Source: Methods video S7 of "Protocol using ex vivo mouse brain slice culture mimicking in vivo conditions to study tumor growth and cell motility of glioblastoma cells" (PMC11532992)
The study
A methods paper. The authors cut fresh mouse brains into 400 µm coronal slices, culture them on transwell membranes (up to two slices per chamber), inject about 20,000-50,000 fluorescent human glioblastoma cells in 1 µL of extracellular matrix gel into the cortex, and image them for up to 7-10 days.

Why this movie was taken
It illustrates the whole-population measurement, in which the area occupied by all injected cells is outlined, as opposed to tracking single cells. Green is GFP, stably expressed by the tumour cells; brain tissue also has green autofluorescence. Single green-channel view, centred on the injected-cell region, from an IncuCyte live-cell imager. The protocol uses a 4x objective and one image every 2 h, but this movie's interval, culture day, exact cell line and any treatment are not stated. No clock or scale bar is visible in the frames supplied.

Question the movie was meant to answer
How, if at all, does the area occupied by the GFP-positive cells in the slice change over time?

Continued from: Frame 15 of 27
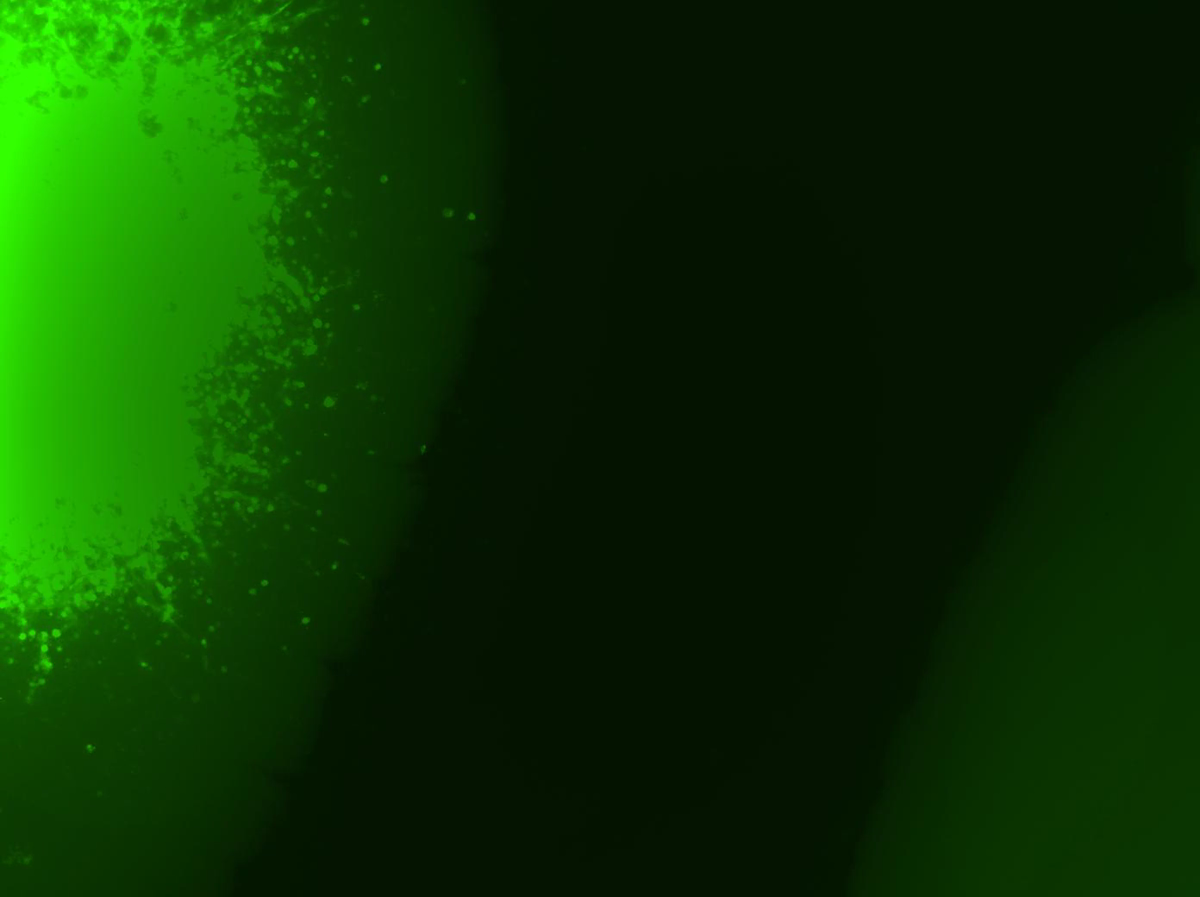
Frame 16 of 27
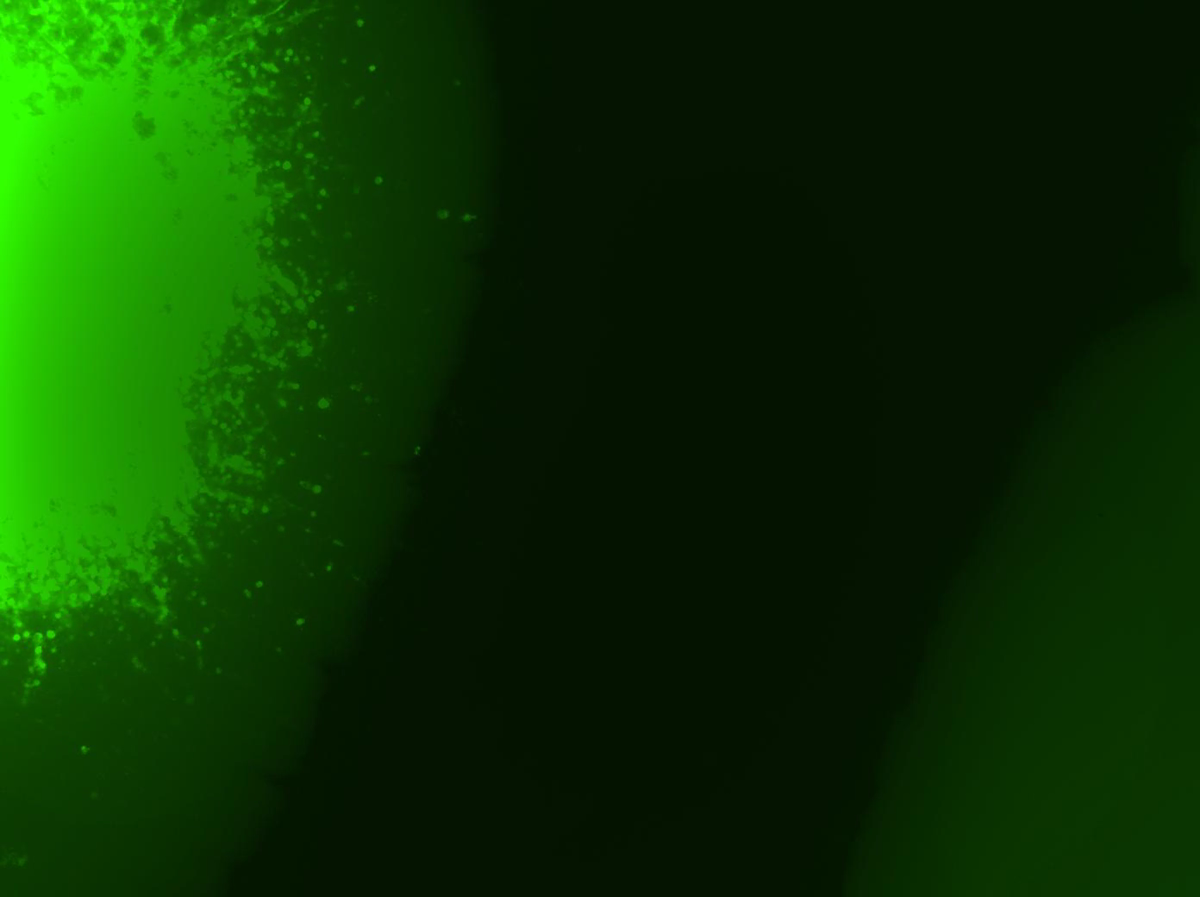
The tumour population holds its area again, while one isolated cell changes shape and two places at the graft's outer edge become active. The outer member of the pair near the slice margin loses its compact round shape, dims and becomes drawn out, with a short point toward the margin, while its neighbour stays roundish. It may be attaching and extending processes, or starting to break up, as the large landmark cell did when it turned ragged; its fate over the next frames should distinguish these.

On the thin strand at the graft's lower outer corner, a small bright body now sits where there was none, between the graft and the round cell. It could be a cell that has entered the strand, or a swelling or fragment carried along it. Midway along the outer edge, the dim cell just outside the fringe brightens and begins to send a faint thin process outward. Both fit cells starting to use host fibres or vessels as a path.

The row and beaded column below the graft persist, and the sheet's edge, its larger gaps and most fringe cells shift together with both slices. That is drift, so neither net invasion nor shrinkage is measurable.

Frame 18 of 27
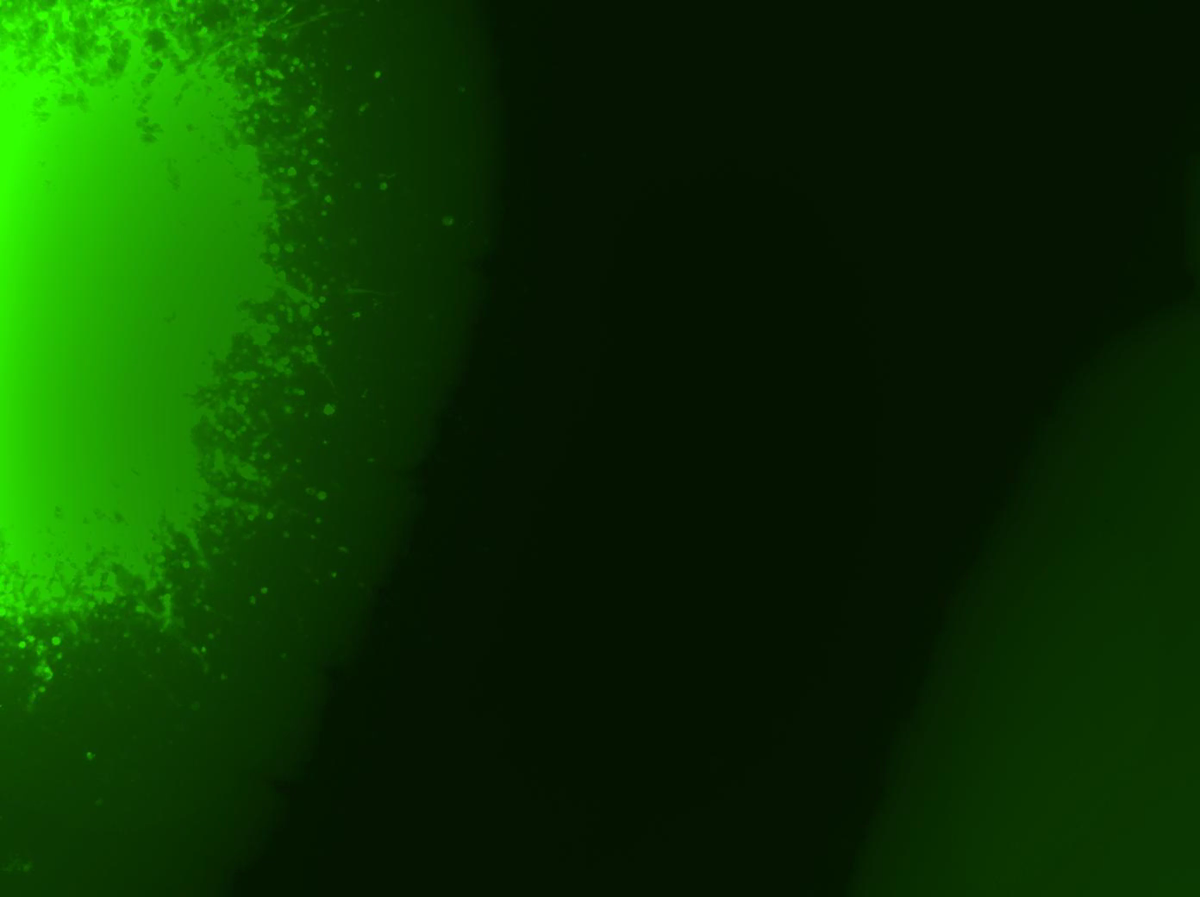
The tumour population loses several of its outermost cells in one step, while cells nearer the graft begin to reach and move outward. The drawn-out outer member of the pair near the slice margin, a tiny doublet at the margin further down and an isolated round cell in the lower fringe all vanish between the same two frames. Only a few faint specks remain where the pair member lay, so its shape change now looks like break-up rather than spreading. Death is probable, though detachment remains possible; other fringe cells stay distinct, so a general GFP drop or defocus is unlikely.

Midway along the outer edge, the dim cell just outside the fringe extends a thin, straight process whose tip advances over the interval, ending several cell widths out in the host tissue, past the landmark cell's remains. At the lower outer corner, the small body on the strand slides outward by about two cell widths, until it lies beside the round cell, which has not moved. Tissue drift does not explain this. It is the first movement along a path that can be followed, although debris carried by a host cell would look similar.

Upper-border gaps redistribute, one larger hole shrinking as others open. The sheet's edge moves with both slices, so the dense area stays nearly level.

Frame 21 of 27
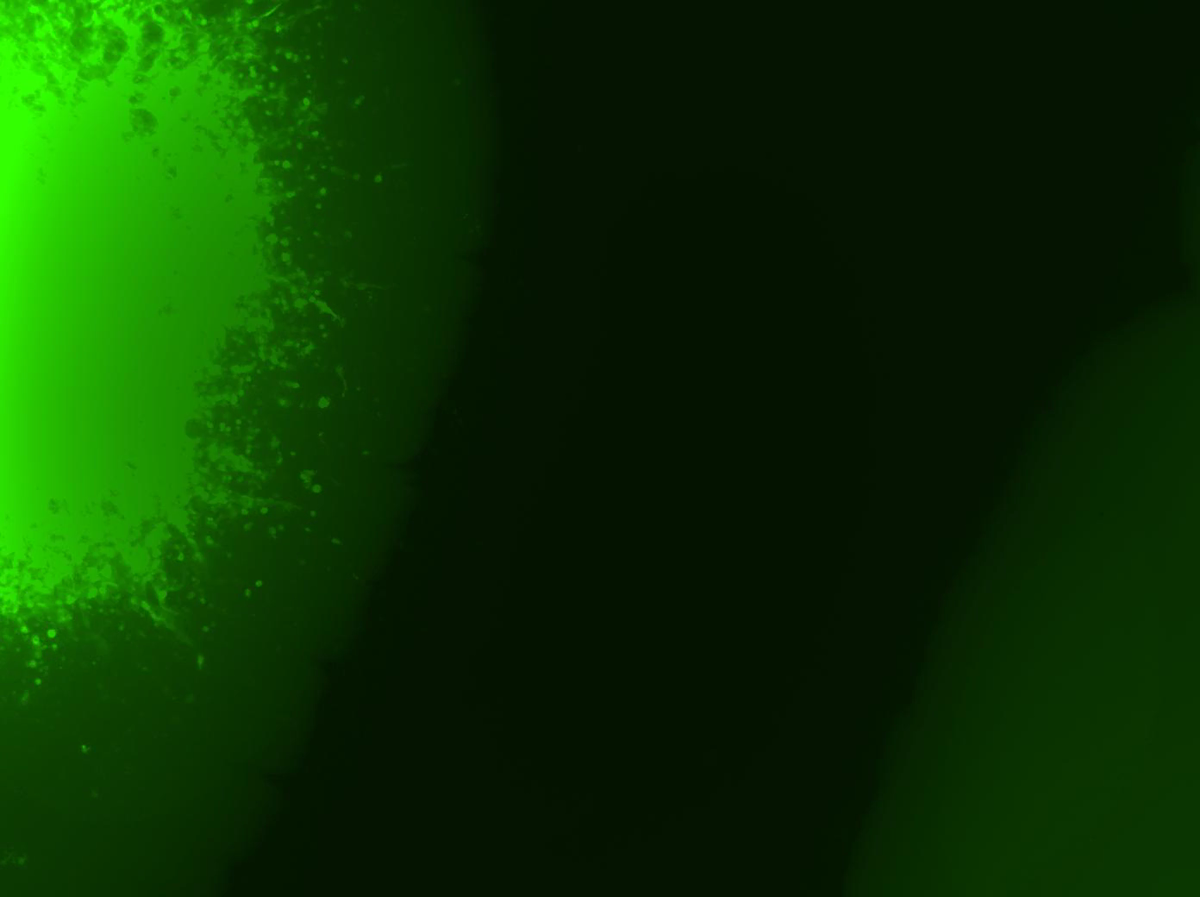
Tumour cells are now leaving the graft's outer edge. At the lower outer corner, the body moving along the strand meets the small round cell and the two become one elongated body, so either they merge in this view or one is lost. A single body then continues outward and by the end lies about two cell widths beyond the round cell's former place. Behind it, a compact, upright GFP-positive body gives way to a splayed pair of elongated profiles at the strand's base. Migration along a host fibre or vessel is probable, though labels for the track are lacking.

Midway along the outer edge, a bright elongated cell emerges from the fringe and stretches outward. Just above it, the thin process stays extended while a swelling, probably the cell body, moves out along it. A little further down, another cell detaches from the fringe, sends out a process and becomes a curved strand farther from the graft. The processes lead and the bodies follow, as in other work on invading glioma cells.

Meanwhile, the remaining member of the pair near the slice margin disappears, leaving a brief haze that fits leaked GFP, a small cell beside the strand's tip also goes, and the beaded column below the graft thins. Several upper-border gaps become larger and rounder, suggesting cells retracting or clumping. The sheet's edge stays nearly level, so single-cell invasion has not become population expansion.

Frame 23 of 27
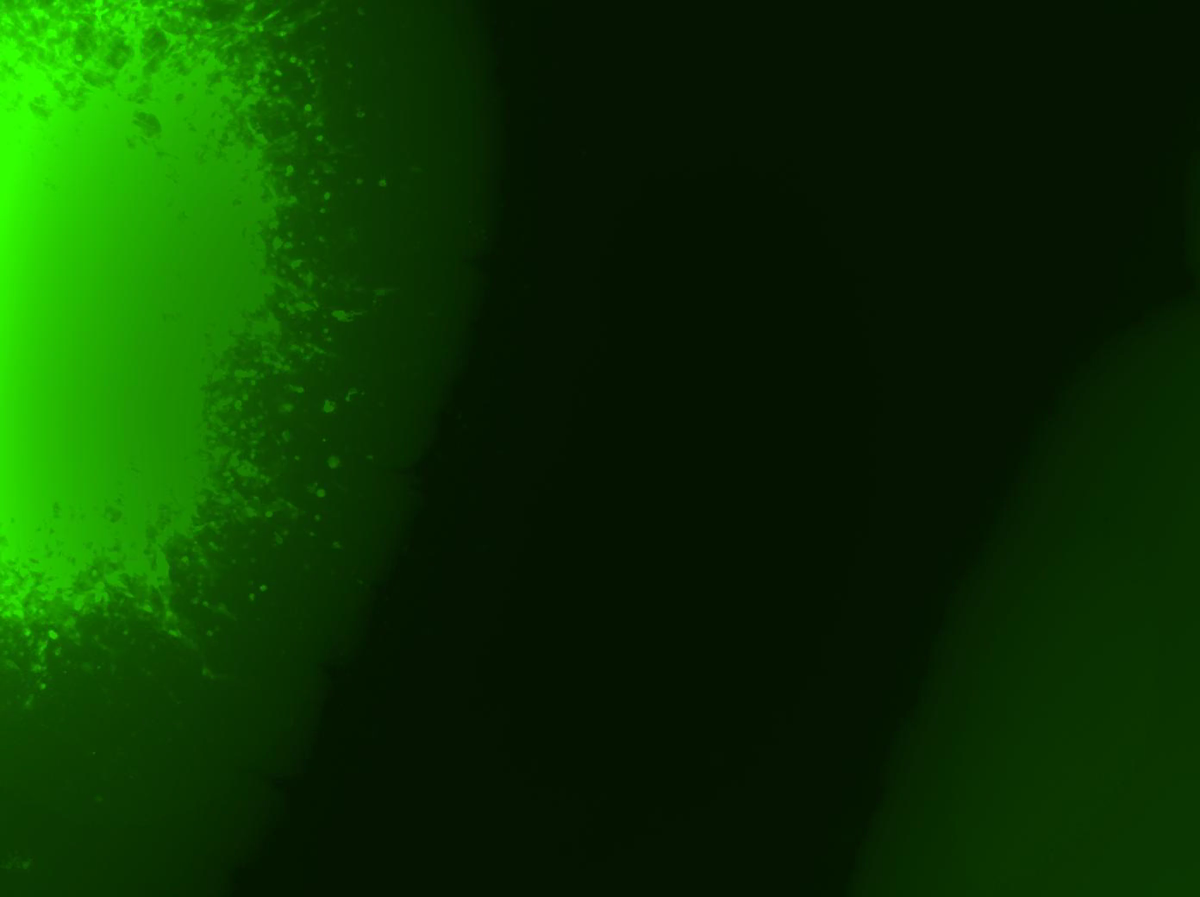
Several tumour cells on the graft's outer edge are now moving, not only reaching. The bright elongated profile midway along that edge, joined to the fringe before, separates as a distinct, drawn-out body and shifts outward by one to two cell widths beyond tissue drift, mostly in the first step. In the thin profile just above it, the swollen cell body moves about two cell widths further out along the process. Body following process is the leading-process migration described for invading glioma cells.

The curved strand nearby draws in its trailing part and becomes a compact, hooked body farther out, so this is rear retraction during movement rather than withdrawal. Further down the fringe, a ragged bright cell shifts sideways by nearly three cell widths and becomes round. At the lower outer corner the body at the strand's tip advances by a little under one cell width and sends a fine process sideways into the tissue.

The isolated cell well below the graft disappears in the last step, leaving a faint speck, probably another death. A notch in the sheet's outer border fills while upper-border gaps grow slightly, so local invasion and loss still leave the dense area nearly level.

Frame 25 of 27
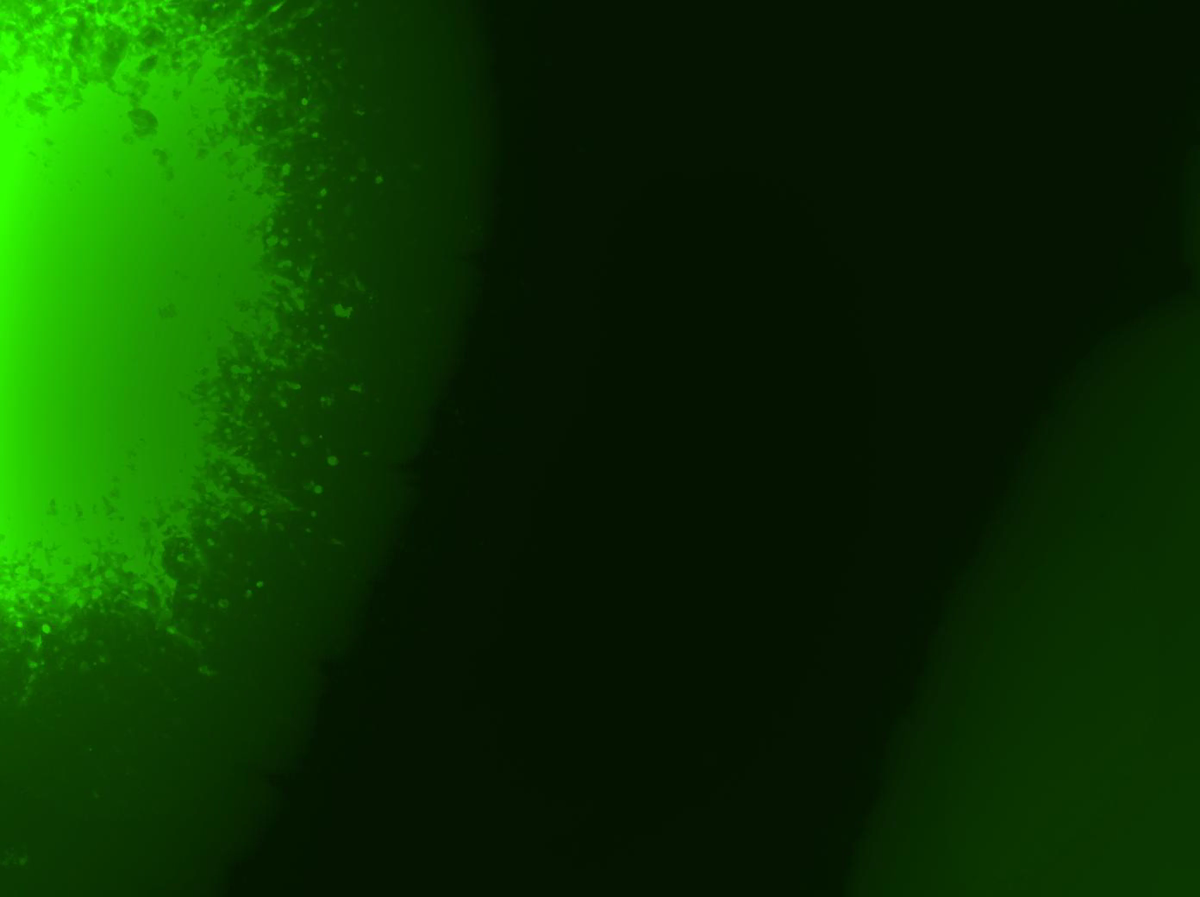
Tumour cells at the graft's edge keep switching between stretched and compact shapes, and movement is not only outward. The bright body midway along the outer edge pulls in its tail and becomes a blocky, jagged cell, with almost no further advance beyond tissue drift. This may be a pause in stop-and-go migration, but rounding before division or early break-up would look similar. Just above it, the cell on the thin process shortens its process and its body falls back by more than two cell widths, undoing most of its advance. The hooked cell below flattens and moves outward by about one cell width.

Further down the fringe, a fan of straight, nearly parallel profiles becomes prominent mainly in the last step, pointing toward the slice margin. These are probably cells or processes aligning along host fibres or vessels, though focus may contribute. Nearby, one long-standing round fringe cell dims and turns ragged, possibly dying, while the recently rounded cell stays round and in place.

Upper-border gaps widen, suggesting local clumping or retraction. The population's outer limit still barely moves, so reshaping has not become measurable net expansion.

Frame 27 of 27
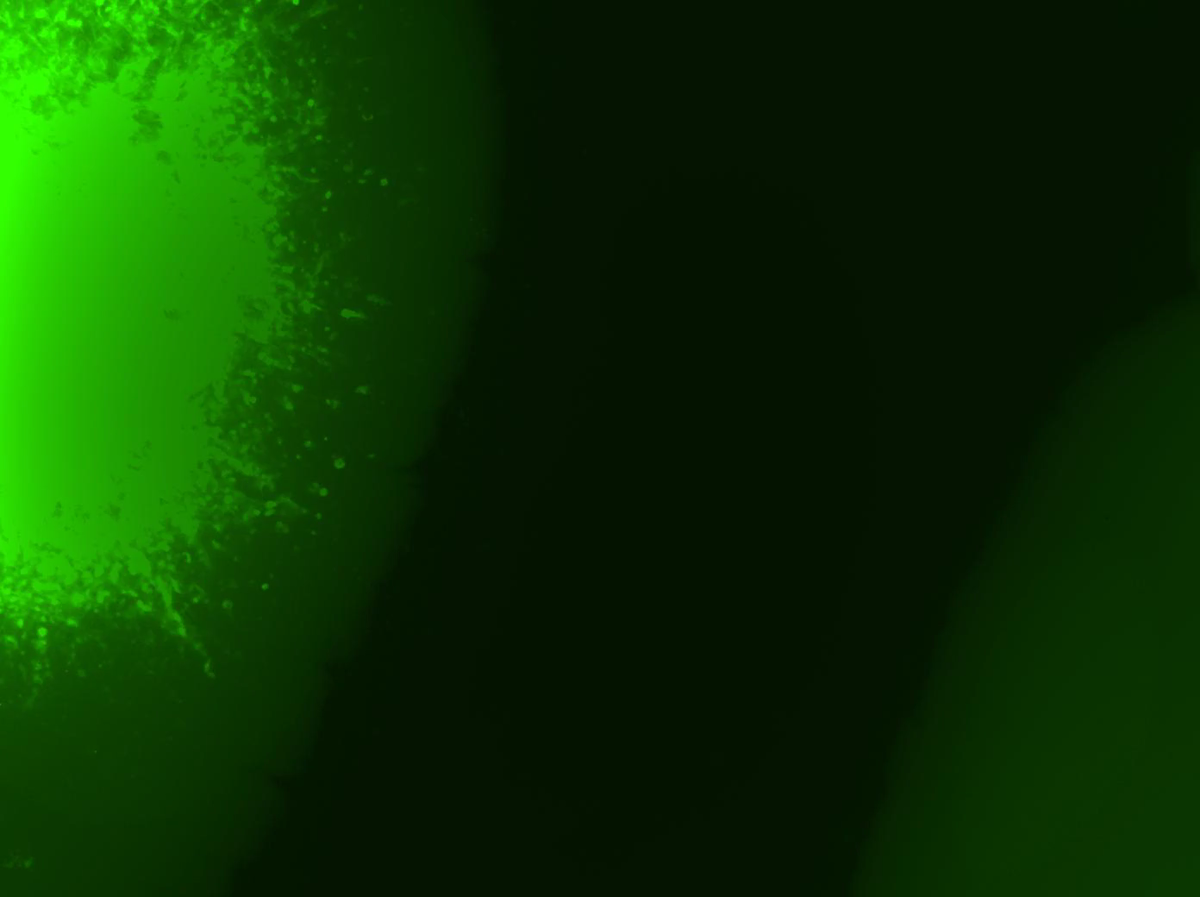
Tumour cells at the graft's lower outer corner build their most continuous outward strand yet. The dark pocket beside it shrinks and then fills, while the broken profiles become a thicker GFP-positive cord. Its tip does not advance beyond tissue drift, so cells are probably lining up along the path already travelled, perhaps a host fibre or vessel.

Midway along the outer edge, the blocky cell stretches again into a tapered body pointing outward. This argues against the early break-up or pre-division rounding I considered, and fits a pause in stop-and-go migration, though it gains almost no ground. The dim cell above it, which had fallen back, moves out again by about one cell width or slightly more as a short, elongated body. The hooked cell below holds its position.

The fan of straight profiles becomes shorter and more broken, and two isolated cells in the lower fringe disappear, by death or loss of focus. The large upper-border hole partly fills as a new gap opens near the sheet's outer edge, and just below it the sheet fills part of a former notch, by no more than focus shifts have produced before.

Over the movie, several single cells leave the graft's edge and many outlying ones are lost, while the dense boundary stays nearly level; the graft extends beyond the view, so its total area cannot be judged.

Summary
GFP-expressing human glioblastoma cells sit in a living mouse brain slice as a dense core with a looser fringe, where attachment, protrusion, division and death would together set the population's territory. Times are frame numbers; the interval is unstated, though the protocol's 2 h would make the movie about 52 h.

At frame 1 the fringe is mostly round, scattered cells, probably placed partly by the injection. In frames 2-4 gaps in the core open and close, mainly through focus changes. Outlying cells are lost progressively from the first frames: of 23 cells or small clusters followed in the outer host tissue, about 17 remain at frame 5, 13 at frame 9 and 7 at frame 27. The large round cell breaks into fragments at frames 6-7; three marginal cells vanish together at frame 17, including one of the pair near the slice margin, and the other member goes at frame 20.

Nearer the graft, cells become invasive. A strand at the lower outer corner is visible from about frame 9, and a small body moves along it by four to five cell widths between frames 16 and 21. Midway along the outer edge a process extends by frame 18, and between frames 19 and 23 at least three more cells leave the fringe or shift by one to three cell widths. Some then stop, round up or fall back, and a continuous cord fills the corner strand by frame 27. The fringe therefore changes from scattered round cells toward fewer, more elongated and motile ones.

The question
The movie answers it only partly. The visible dense population stays nearly level: after drift is removed, its outer edge stays within about one or two cell widths of its start, a range that focus alone can produce. The merged GFP area falls by some 5-9%, mostly through gaps in the core. Single-cell invasion, clearest in frames 16-23, does not become measurable expansion.

The result depends on the outline. A boundary around every GFP-positive cell would shrink on its outer side, because most cells near the slice margin in frame 1 are absent by frame 27; a boundary around the dense sheet would barely change. Part of the graft lies outside the view, so total area cannot be measured. Clipping, focus changes and the lack of a scale also prevent conclusions about cell number or absolute invasion speed.

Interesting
1. Isolated cells disappear while most near the graft persist, and at least two leave specks behind. Isolation may deprive them of contact or survival signals, or host microglia may clear them. I am sure that they are lost from view, fairly sure that some die, and unsure why. A death dye, labelled microglia and z-stacks, with microglial depletion or a caspase inhibitor, would test this.

2. At the lower outer corner, a strand seen from about frame 9 carries a moving body at frames 16-21 and becomes a cord by frame 27. Early cells may open a path that others follow, perhaps along a vessel: in mouse brain slices, U251 glioma cells preferred vessels to white matter tracts [PMC6818150]. I am fairly sure of the movement, unsure of following, and cannot exclude debris carried by a host cell. Mixing two tumour-cell labels and staining vessels, myelin, astrocytes and microglia would show who enters and along what.

3. Some gaps near the upper border recur or persist, including one inside the core that is clear from about frame 9 to 27. Cells may be clumping around a host structure, or dying locally. Confidence is low, because clipping hides dim cells. Unsaturated confocal stacks with nuclear, vessel and death markers would separate these.

